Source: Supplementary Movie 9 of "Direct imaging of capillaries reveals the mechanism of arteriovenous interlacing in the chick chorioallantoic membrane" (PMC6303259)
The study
The authors grow chicken embryos without their shells in plastic cups and film the living chorioallantoic membrane (CAM), a thin, vessel-rich membrane outside the embryo, to ask how arteries and veins come to lie between one another.

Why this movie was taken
It is one of several time-lapses following the vessels as the CAM develops. It shows one region where arteries and veins interdigitate, in a day 8 embryo, over 12 h at 4X magnification. No dye, label or treatment is described. Red blood cells act as natural tracers: each time point is computed from a short video whose frames are sorted, aligned and combined, so only vessels carrying flow appear. Green is a display colour, not fluorescence; brighter means more light absorbed by red cells. Single panel; black margins lie outside the image. The frame interval is not stated for this movie (51 frames in all), and there is no clock or scale bar.

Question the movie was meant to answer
How do the arteries, the veins and the capillary network between them change over these 12 hours, in size, density and position?

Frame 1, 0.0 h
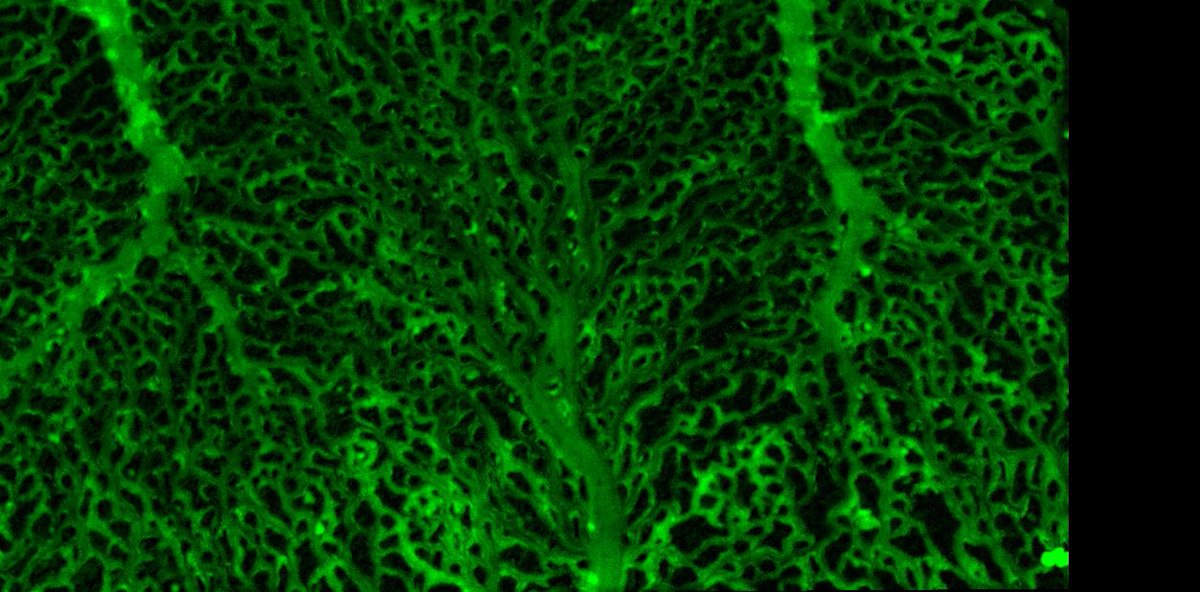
The chorioallantoic membrane is the chick embryo's respiratory organ: allantoic arteries bring oxygen-poor blood from the embryo, a near-planar capillary plexus exchanges gas, and veins return the oxygenated blood. In developing vascular beds generally, endothelial cells respond to flow and pressure, so well-perfused capillaries tend to widen into larger vessels while poorly perfused ones narrow or regress. The movie tests how that remodelling sets the positions of arteries and veins, and what happens to the capillaries between them.

At the start, the circulation already has a hierarchy. Two large vessels enter from one side and a third tree reaches between them from the opposite side, so the two sets interlace without any evident large direct connection. The central tree is very probably a vein: many fine channels converge gradually on its trunk, faint streamlines run along it, and it absorbs less light than the flanking pair. In another day 8 recording from the same study, vessels labelled as veins have just this form, while labelled arteries stand out more strongly from the mesh, as the flanking pair does. Flow direction is not shown here. Red cells fill a continuous capillary mesh between the trees, and the dark islands are tissue without detectable flow. Near the central tree, the mesh is drawn out into channels pointing toward it, suggesting capillaries already aligned with flow; elsewhere, as beyond the right flanking vessel, it stays more honeycomb-like.

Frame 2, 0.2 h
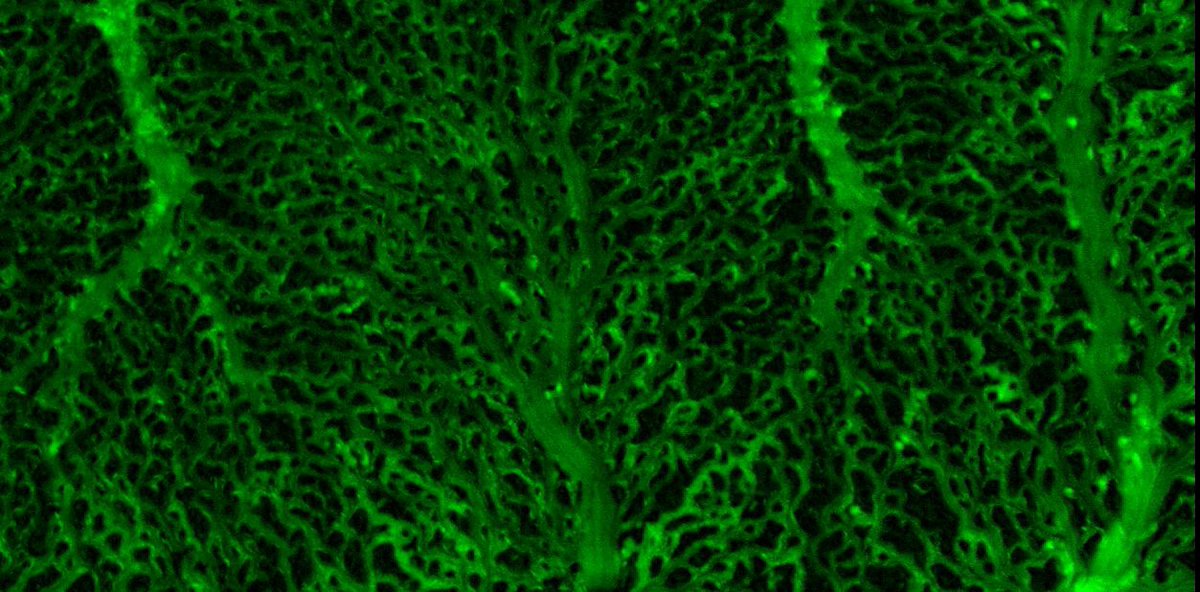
The vascular layout holds steady over this short interval. The large vessel now seen beyond the right flanking one did not form in these minutes: that tissue lay outside the imaged area before, and a fully formed trunk could not assemble so quickly.

The newly included trunk extends the alternating pattern. Like the central tree, it thickens toward the side opposite the flanking pair's entry, takes in tributary-like branches at acute angles and carries lengthwise streamlines, so it is probably a second vein. Its broad lower trunk absorbs more light, consistent with a deeper column of red cells. Capillaries beside it are partly drawn out toward the trunk, which qualifies my earlier description of this side as mostly honeycomb.

Between the trees, many tissue islands and capillary loops remain recognisable. Some segments brighten or fade, most likely through moment-to-moment differences in red-cell flow; this does not yet show capillary growth or regression.

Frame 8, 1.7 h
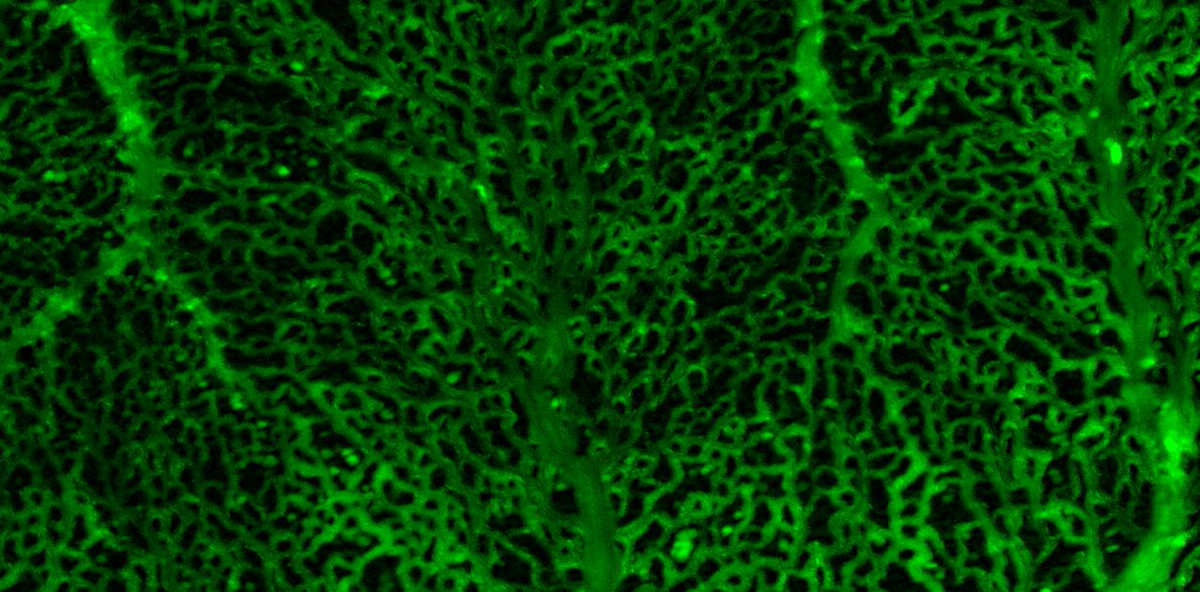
The membrane is growing or stretching, carrying its vessels with it. The left flanking vessel drifts outward, the right one moves less, and the second vein shifts away from the central trunk, whose base hardly moves. The territory gains roughly a tenth in area since 0.2 h, too evenly for independent migration of vessels.

Within this hierarchy, the right flanking vessel becomes about a quarter narrower while the tissue around it spreads. The left vessel keeps its width, so a change of focus across the whole image is unlikely; a local fall in flow or a constriction of that vessel would fit better. The central tree's upper tributaries lose their smooth outlines, with capillary mesh more evident across their course. Lower flow or plexus lying over them could explain this, so it does not establish regression.

The capillary bed stays continuous. Dark patches beside the right flanking vessel come and go, as expected of intermittent red-cell perfusion rather than capillary loss. One oblique path toward the second vein stays comparatively strong from about 1.2 h; it may be a favoured flow route, but half an hour is too short to call it a new vessel.

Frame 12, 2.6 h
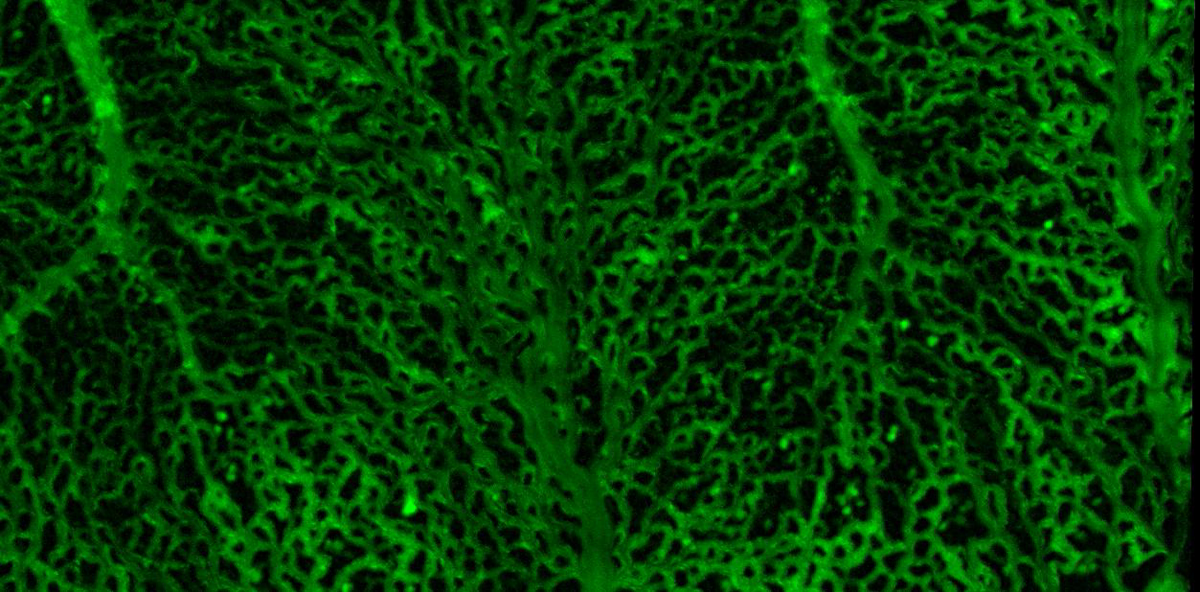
The artery-vein layout persists while the membrane keeps spreading, by about another tenth in area. The left flanking vessel's fork and the right vessel's bend move about 5% farther apart as the central trunk's base stays nearly still. The same expansion carries the second vein's broad lower trunk largely beyond the imaged area, so its disappearance is not regression.

Between the right flanking vessel and the second vein, capillaries increasingly form parallel, oblique channels that converge on the vein. The path noted earlier is still recognisable, which strengthens the case for a preferred drainage route, though it still joins mesh on both sides. Flow may be favouring these channels, but tissue stretch could also align them.

The right flanking vessel stays slim, and the branch below its bend becomes thin and dim. That branch nevertheless remains traceable as a continuous channel at 1.9, 2.2 and 2.6 h before it dissolves into mesh, so it is still perfused and has not broken up into plexus. Less flow through this vessel and its branch would explain both changes. The surrounding mesh is continuous, with no clear net capillary loss.

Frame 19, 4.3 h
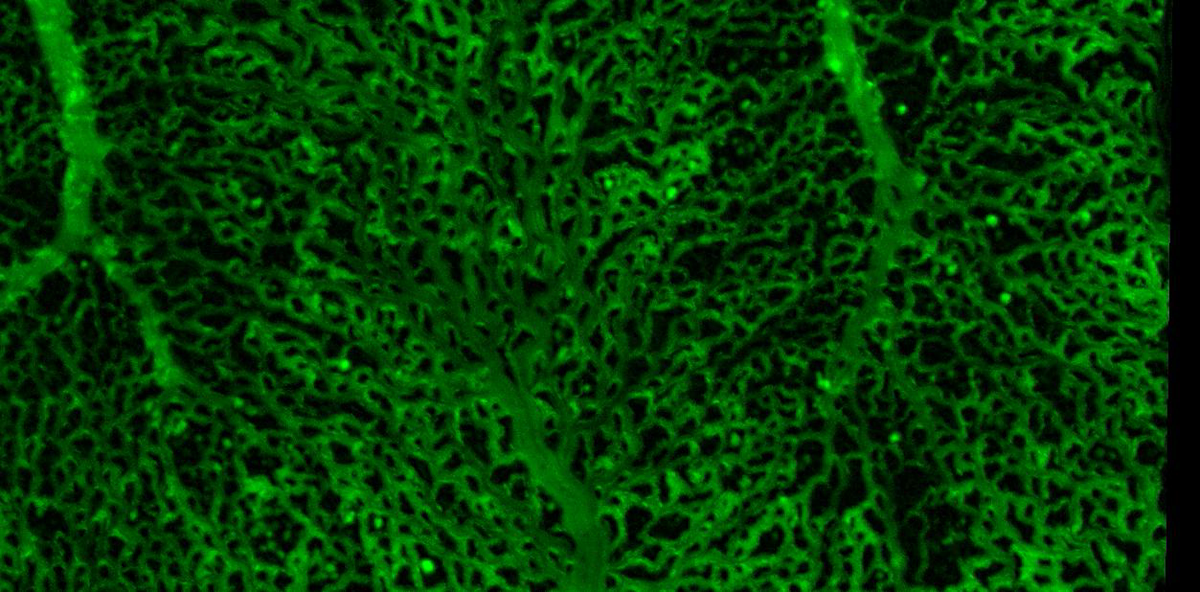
The right flanking vessel's branch is widening again. It was only a thin channel at 2.6 h; by 3.8-4.3 h it is a broader, smoother one, roughly half as wide again, before dissolving into mesh. The parent vessel itself is still slim, so the branch is probably taking a larger share of the flow; whether its wall has grown or it has simply distended is open.

The capillary bed is growing with the membrane. The left fork and the right vessel's bend are about 7% farther apart than at 2.6 h, and the territory is now some 40% larger in area than at 0.2 h, yet tissue islands are no more widely spaced. Stretch alone would have spread them out, so new capillary loops must keep appearing or being opened to flow. Beyond the right vessel this is visible as oblique channels breaking into a finer network with smaller islands, so the supposed drainage route is less persistent than I thought. New tissue pillars splitting capillaries (intussusception) could do this, as could recruitment of unperfused segments.

The second vein has been carried almost out of view. The central trunk stays smooth near its base, while its upper tributaries remain interwoven with mesh.

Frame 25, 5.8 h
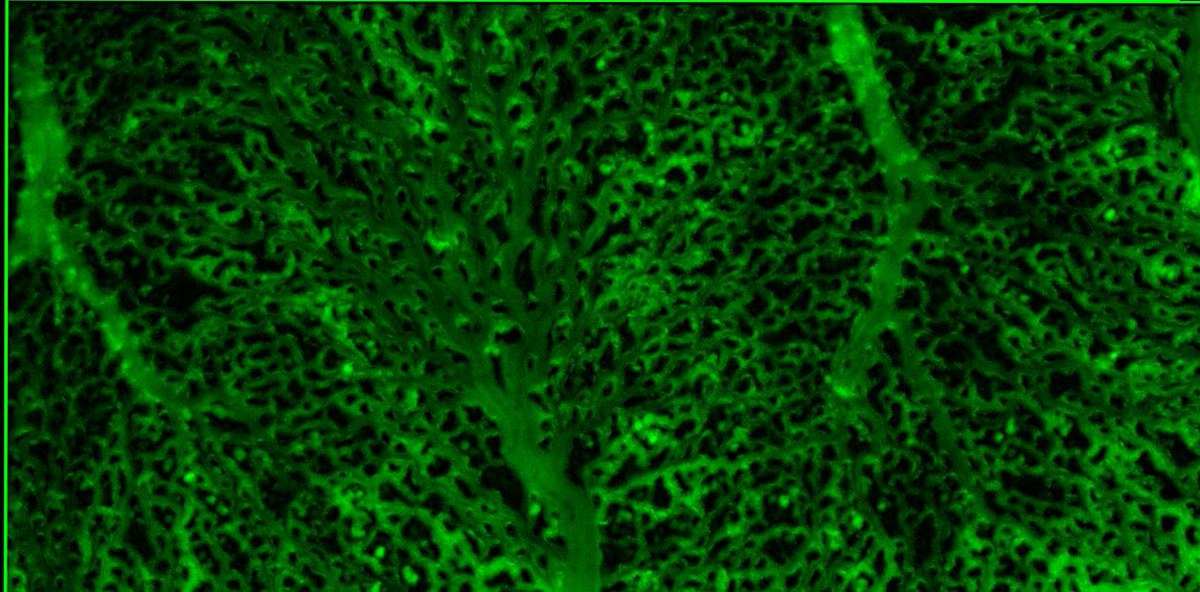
The central, probably venous, tree is extending its drainage into the capillary bed. Mesh above its trunk increasingly runs together into broad, smooth channels separated by elongated tissue islands, clearest from 4.8 h on and pointing toward the trunk. Flow-driven widening and fusion of neighbouring capillaries would explain this, although fuller red-cell filling or better focus could contribute. It argues against my earlier suggestion that these tributaries might be losing flow.

The arterial side is dilating too. The right vessel regains about its starting width, its lower part is now clearly wider than at the start, and a second, thinner branch can be traced from it into the mesh. The left vessel's inner branch, once patchy at its origin, joins its parent as a continuous channel. These are existing paths carrying more flow; new sprouts are not needed to explain them.

The left fork and right bend separate by roughly another 6%. The territory is about 1.5 times its area at 0.2 h with islands still as closely spaced, so capillaries have been added in step with growth. Strips beside both arteries, notably along the left inner branch, have stayed poorly filled in most frames since about 3 h. That persistence exceeds a brief flicker, but it does not separate weak perfusion from capillary loss.

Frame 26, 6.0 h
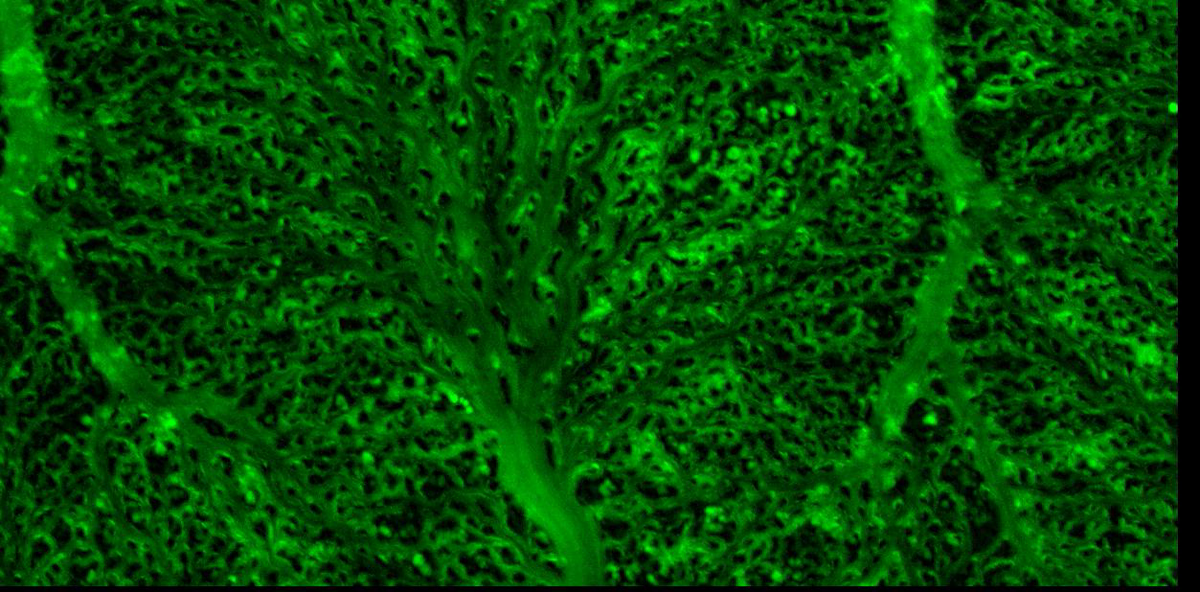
The circulation has stepped up: the arteries and the venous trunk are wider, and the capillary bed between them is finer. The right flanking vessel is now well over half as wide again as at 2.6 h, its lower fork is broad, and the left vessel's inner branch reaches farther into the mesh. Long, gently curved channels converge on the central tree from both sides, strengthening its identification as a vein.

So much change is unlikely in 15 minutes. The left fork and right bend separate by about another 8%, both axes enlarge together, the imaged area shifts, and the mesh pattern differs as much as it would after two to three hours at the earlier pace. A pause or repositioning in the recording is likely, so I would not calculate a rate.

The finer mesh is not just a display effect. Tissue islands are about 13% more numerous per area, where stretch alone should have made them about 13% sparser, and they are smaller. Capillary loops have therefore been added or newly opened, by pillar splitting or recruitment. The authors describe this movie as spanning a new wave of capillary growth that lowers resistance, raises flow and dilates the vessels. The dilation and the denser bed are visible here; flow itself is not, and the right artery had begun widening before this step.

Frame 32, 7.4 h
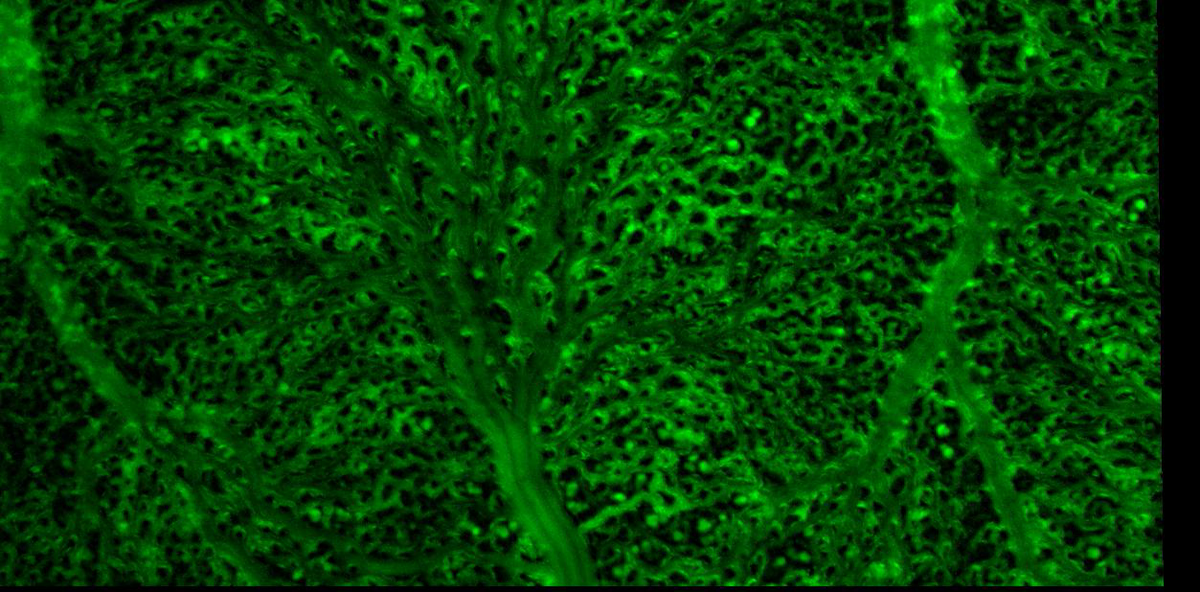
The flanking, probably arterial, vessels are carrying flow farther into the plexus. Both arms of the right vessel's lower fork become smoother and more continuous from about 7.0 h, and by 7.4 h the inner arm curves clearly through mesh toward the central tree. Side branches at the right bend and high on the left vessel, already faintly present at 6.0 h, are easier to follow. Greater flow through existing capillary paths, with some widening, probably explains this; no sprout is visible.

The central tree gains a longer continuous tributary toward the upper left, while parallel streamlines sharpen in its trunk. Blood from converging tributaries often flows side by side without mixing, which further supports a vein. The trunk itself does not clearly widen.

Spacing between the flanking trees grows only about 2%, supporting a recording discontinuity before 6.0 h. The denser capillary bed persists: islands stay small and closely packed across most of the mesh, so the gain seen at 6.0 h was not a momentary change in filling. Beside the central tree's right edge, a patch of larger islands is a local exception.

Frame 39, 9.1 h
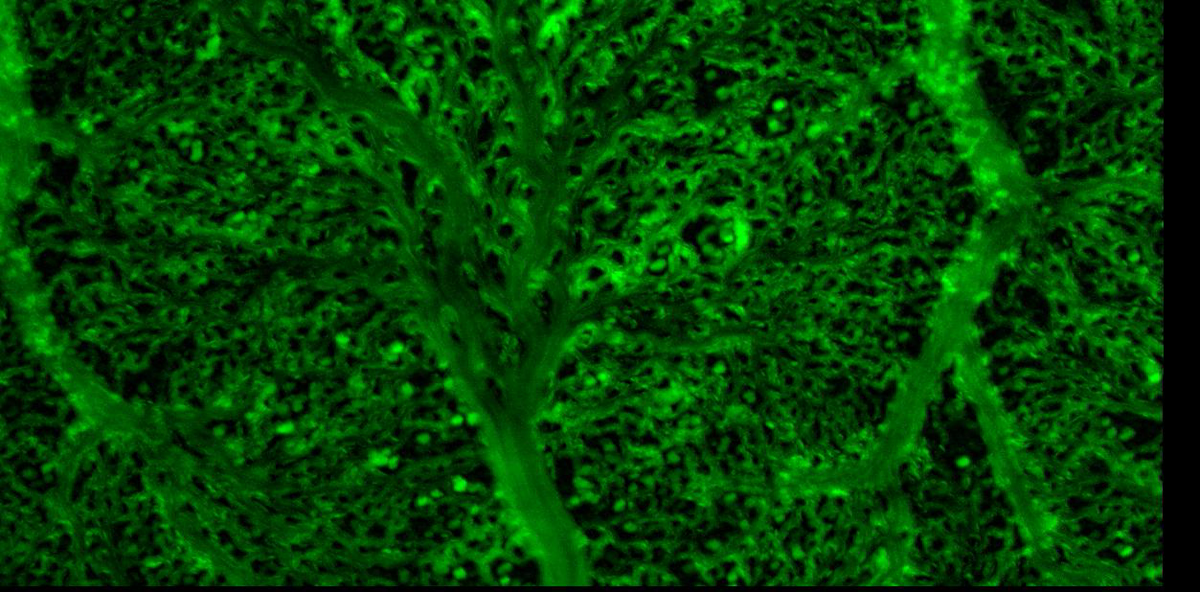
The central tree, probably a vein, is turning capillary mesh into proper tributaries. Above its trunk, many narrow channels among tissue islands resolve into two main arms; the left one becomes a broad, smooth vessel from about 8.2 h and continues toward the upper left, while a ladder of islands still separates it from the right arm. Neighbouring channels are probably widening and fusing as intervening tissue pillars shrink or disappear, although single pillars cannot be followed here. Venules in other chick membranes have been watched forming this way, by fusion of parallel capillaries and loss of the islands between them, called coalescent angiogenesis [PMC8669669]. Because this builds over more than an hour, fluctuating red-cell filling alone is a weaker explanation.

Long side channels from the right also feed this tree more distinctly from 8.2 h, ending in mesh before reaching the opposite vessel. The right flanking vessel and its lower fork look somewhat broader, but the inner arm gains little ground and its curved tip dims and returns. Thus the vein extends while capillaries still separate the two sets.

The flanking trees move about 3-5% farther apart, with mesh filling most of the gap. Against the left artery, however, a strip of mesh above its upper side branch has been almost empty of red cells since about 8.7 h, and the mesh inside the right fork is thinning; it is too early to say whether these capillaries are lost.

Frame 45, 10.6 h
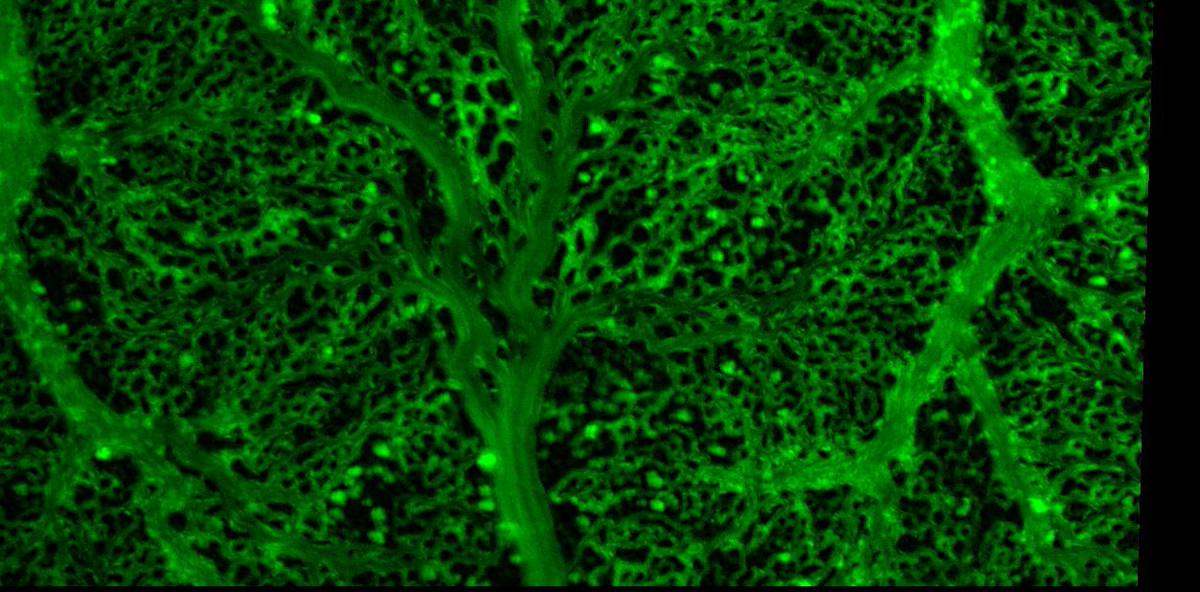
The central venous tree is completing its change from capillary mesh into discrete collecting vessels. The right arm, still bordered by many small pores at 9.1 h, becomes smoother with clear streamlines from 9.6 h. By 10.6 h both arms are sharply separated from a coarser honeycomb, while elongated islands persist near their junction. Local channel fusion probably consolidates drainage, although sharper focus exaggerates the contrast; the trunk does not clearly widen.

Near the top of the right flanking vessel, probably an artery, a side branch becomes continuous from 9.6 h and curves into the plexus toward the venous side channels. It still ends in mesh, so interlacing is being refined at smaller branches without a visible direct shunt.

Mesh next to the arteries is being left out of the circulation. Above the left vessel's upper side branch it has now stayed nearly empty for about two hours, and inside the right fork it thins gradually until red cells fill only about an eighth of it, while mesh midway between the trees stays about 60% filled. Such a slow, sustained and local decline fits capillaries losing their inlets as flow concentrates in the branches better than intermittent perfusion does, though empty but open capillaries would look the same.

The flanking trees separate by only about 2%. The dark patch beneath the venous side channel is too recent to count as capillary loss.

